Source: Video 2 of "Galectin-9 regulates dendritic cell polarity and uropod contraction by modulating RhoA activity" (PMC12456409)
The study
The authors deplete galectin-9, a sugar-binding protein found in the cytosol and on the cell surface, from human dendritic cells grown from blood monocytes. They test what it does in cell migration, cell shape and the signalling that controls the cytoskeleton.

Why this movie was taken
It is part of the description of cell shape during movement in a 3D collagen gel without an added chemokine gradient. This cell comes from a culture given siRNAs against LGALS9 (galectin-9 knockdown). Companion movies show a control cell (Video 1) and a knockdown cell pretreated with recombinant galectin-9 (Video 3). Single grey panel; no fluorescent marker is described. The caption says spinning disk confocal, 10x air objective, 37°C, but the frames look like transmitted light. Frames are 2 min apart according to the caption; 18 frames would cover about 34 min if none were dropped. No clock or scale bar is visible in the frames supplied.

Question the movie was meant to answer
How do the position and shape of a galectin-9 knockdown cell, including its front and rear, change over time in collagen?

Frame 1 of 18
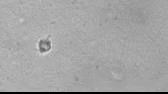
A human monocyte-derived dendritic cell sits in a 3D collagen gel after siRNA depletion of galectin-9. From other work, dendritic cells cross such gels in a largely amoeboid way: actin polymerisation pushes protrusions into gaps between fibres at the front, while RhoA-driven myosin II contraction squeezes the cortex and pulls in the rear, with little need for integrin grip. Moving forward depends on keeping these two activities at opposite ends. Galectin-9 binds glycans on surface proteins and also acts in the cytosol, so its loss could disturb the signals that divide protrusion from contraction. With no added chemokine gradient, any polarity has to arise from the cell itself or from local differences in the matrix.

At this moment the cell is compact and shows no clear front or rear. Its body is nearly round and slightly angular, and one short, thin process reaches into the gel from one side. That process could be an exploratory protrusion or the remnant of a retracting tail; a single frame cannot tell. The rounding probably reflects cortical tension exceeding protrusion, but it is not evidence of a knockdown effect, since the companion control cell also gathers into a compact, though more lobed, body between steps. Contrast comes from refraction, so actin, myosin and the collagen fibres are not resolved.

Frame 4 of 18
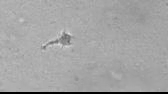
The dendritic cell has polarised and moved off, but its rear has not followed. The body travels nearly two of its own diameters in about 6 min, while the tail tip stays where the back of the cell first lay, so much of this movement is stretching. The body's steps shorten as the tail lengthens, perhaps because the tether resists, though the front could also be pushing less.

The tail begins as a thick knob, becomes beaded with a swelling near the body, then thins into a strand, suggesting that cytoplasm is moving forward while the tip stays held. Short projections now surround the body, without one dominant leading protrusion. The thin process seen at the start was not the tail, which formed on the other side.

The tip may be held by adhesion or caught between fibres, with too little RhoA–myosin II contraction to free it. Galectin-9 loss could weaken that contraction, but a brief tether alone does not show a retraction defect.

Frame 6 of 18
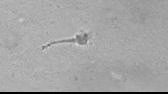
The dendritic cell keeps driving its body forward without recovering its rear. In about 4 min the body advances nearly one and a half of its diameters while the tail tip barely moves, so the tail roughly doubles in length. The front can clearly pull or push the body through the gel with the rear still held. The two steps are similar in size, which weakens my earlier suggestion that tether resistance was slowing the cell.

The tail becomes a thin, fairly even strand, with small swellings remaining near its end. It narrows only slightly as it lengthens, and its summed darkness rises by more than half, so the body is probably paying out membrane and cytoplasm into it rather than draining it forward. Its gentle curve suggests that surrounding fibres support it or that it is not under strong tension. The body meanwhile changes from a blunt wedge to a lobed shape, so protrusion stays active.

About 10 min in, the retraction lag is harder to call brief, fitting weak rear contractility, but a firmly trapped tip would look alike.

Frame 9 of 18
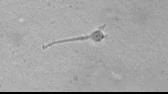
The dendritic cell still advances by lengthening rather than by recovering its rear. Its body moves about one and a third diameters in about 6 min, while the tail tip stays put and the tail grows by nearly half. Progress is slower than before and uneven: the body gains little while its front is ragged and many-lobed, then moves about twice as far per step once it becomes smoother. The pause therefore probably reflects competing protrusions rather than the tether alone.

The tail loses much of its curve as the body pulls away, suggesting it is now under more tension, although a bend near the tip persists, perhaps where fibres hold it. It lengthens without clear thinning. Its summed darkness still rises, by about a fifth, but less than its length does, so the body probably keeps feeding in some membrane and cytoplasm while the tail's existing contents are spread more sparsely.

The body is now nearly round, with two slender processes diverging ahead, probably probing or gripping fibres. At about 16 min, protrusion and cortical rounding clearly persist without rear release, consistent with weak rear contractility or a trapped tip.

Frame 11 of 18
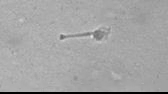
The dendritic cell finally frees its rear, and the tail recoils while the body stays almost in place. During the first 2 min the tip barely moves, but the tail thickens at the bend next to it, leaving a thin end piece, as if material were already being pulled off the anchor. In the next 2 min the tip jumps about one and a half body diameters forward, the tail loses roughly a third of its length and its bend, and the end becomes a dark knob, probably cortex and cytoplasm bunching as it shortens. No remnant is visible at the old site, so the tip probably detached rather than snapped off.

A held tip letting go fits this abrupt release, driven by stored tension, myosin II contraction or both. Rear retraction is therefore delayed rather than absent, though weak contractility could still explain the delay.

The front meanwhile throws out a broad, ragged protrusion to one side, then redirects its processes ahead, with little net advance.

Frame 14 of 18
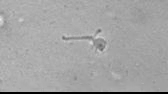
The dendritic cell shifts its body sideways instead of finishing its rear retraction. After the recoil, the tail tip moves less than about a quarter of a body diameter in 6 min and the tail keeps almost its full remaining length. The release was therefore partial: the jump probably spent stored tension, and the tip then caught again or contraction was too weak to continue. The knob at the tip shrinks, perhaps as its contents spread into the tail.

The body first draws back slightly and rounds up between two diverging tufts of protrusion, then moves sideways by almost a diameter, with little net forward progress. The process on the other side becomes a knob-ended branch rooted near the tail neck, so a former front structure now trails beside the rear. In other work, dendritic cells retract losing branches through microtubule-regulated RhoA contraction [PMC7265309]. The tail has stayed out through the whole interval, consistent with weak contractility or with fibres holding it, but the branch has trailed for only 2–4 min, too briefly to call its retraction defective. The new leading side is blunt with a small point, so repolarisation looks tentative.

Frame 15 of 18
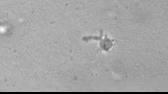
The dendritic cell lets go of its rear a second time, and now the body moves forward as well. In 2 min the tail tip jumps about one and a half body diameters while the body advances about half of one, so the tail loses over a third of its length. After the previous slow creep, this fits stick-slip retraction: the tip catches, then slips free. The tail thickens unevenly and its end swells, probably because cytoplasm and cortex bunch up faster than they drain into the body. Stored tension, myosin II contraction or both could drive this, so the rear can retract, but only intermittently.

The side branch loses its knob and swings more upright: its tip hardly moves while its root is carried forward, suggesting that fibres hold the tip. The rounded body puts out a short stub beside the branch and a small process ahead. It resumes roughly its earlier heading, so the sideways shift did not set a new course.

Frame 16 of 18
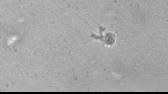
The dendritic cell keeps recovering its rear, more slowly than in the last jump but without stalling again. In 2 min the tail tip moves about three-quarters of a body diameter toward the body, and the tail loses roughly another quarter of its length. Shortening over two consecutive intervals suggests sustained myosin II contraction, so "only intermittently" undersold this phase, although a recoil damped by the gel would also slow like this. The tail stays thick but its summed darkness now falls at least as fast as its length, so its contents are probably draining into the body about as quickly as it shortens, unlike in the previous jump.

The body shifts a little under half a diameter, more toward the branch side than forward, and the short stub there is no longer distinct, perhaps absorbed as the body moved into it. The side branch persists and its tip spreads into a small fork, suggesting renewed actin-driven protrusion and weakening my view of it as a passive, held remnant. Branch and tail now join the body through a short common neck. With no clear process ahead, protrusion is still poorly separated from the rear, which could reflect galectin-9 loss but needs the control for comparison.

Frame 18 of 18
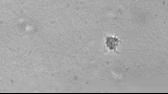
The dendritic cell completes its rear retraction, absorbing both trailing extensions within 4 min. The tail goes first: its tip covers more than a body diameter in 2 min, leaving one short hooked process whose end lies where the branch tip was, so this is probably the branch. The branch then disappears too, as the body moves about half a diameter away from that side. No remnant is visible, so withdrawal is likelier than breakage.

Myosin II contraction probably drives this, since recoil alone would not clear two extensions in turn. That weakens my idea of constantly weak contractility: delayed or poorly coordinated contraction, or stubborn trapping by fibres, fits better.

The body ends compact but ragged, with small processes mainly on the side away from the old branch, so protrusion is better separated from the rear, though no dominant front has formed. Over about 34 min the cell thus elongated, stalled and gathered itself in; linking that delay to galectin-9 loss needs the control and rescue cells.

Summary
Dendritic cells crossing collagen must couple actin-driven protrusion at the front to myosin II contraction at the rear, and this galectin-9-depleted cell separated the two in time. It began compact, with no clear front. By 6 min its body had moved off while the tail tip stayed behind. By 16 min the body was about four and a half of its own diameters away, with a tail of about four. Most of the body's net advance happened in this phase, so protrusion carried it forward without rear recovery.

The tip first came free between 18 and 20 min, but the tail stayed long until 26 min while the body shifted sideways and a former front process became a trailing branch. Between 26 and 34 min the tail shortened, thickened and was absorbed, followed by the branch. The cell ended compact. Catching and slipping of the tip, followed by sustained contraction, probably explains this sequence; neither myosin nor collagen was visible.

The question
The movie answers this clearly for one cell. It travelled about five and a half diameters net and changed from round (frame 1) to a body with a long tail (frames 4–9). It then retracted in steps (frames 11 and 15–16) and became compact again (frame 18). The front was changeable, alternating between lobes, ragged protrusions and paired processes without one lasting leader. The rear lagged about 18 min before its first clear release, but it could retract fully.

The companion cells also form tails, but shorter and briefer ones. The control cell's greatest length was about 60% of this cell's, and the cell given recombinant galectin-9 reached about 70%; in both, tails were recovered within several minutes. The control stayed more lobed and also travelled further if the movies share a scale. That fits slower rear recovery after galectin-9 loss, but with one cell per condition the movies do not show that it caused the lag. A trapped tip would look similar, and many cells per condition are needed.

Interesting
First, advance and rear recovery were largely out of phase: the body gained only about one and a third diameters net after 16 min. Contraction may be triggered late, perhaps by tension or tail length. I am confident of the timing, not the cause. Imaging a RhoA sensor with myosin light chain, then cutting tails by laser, would separate delayed activation from passive recoil.

Second, the tail thickened as it shortened, with a swollen end at 20 and 28 min. In both jumps its summed darkness fell less than its length, so cortex and cytoplasm may gather there faster than they drain into the body. I am moderately sure, since darkness here is only a rough guide to content. Membrane and cytosol markers with labelled actin could identify what gathers.

Third, a front process became a side branch, outlived several tail movements and was absorbed last. In mouse dendritic cells lacking the RhoA activator Lfc, competing branches fail to retract and cells elongate and entangle in complex surroundings [PMC7265309]. Here competing branches may delay commitment to one path, or fibres may hold the branch; I am unsure which. Fibre reflection imaging with microtubule labelling, and local ROCK inhibition, could distinguish them.

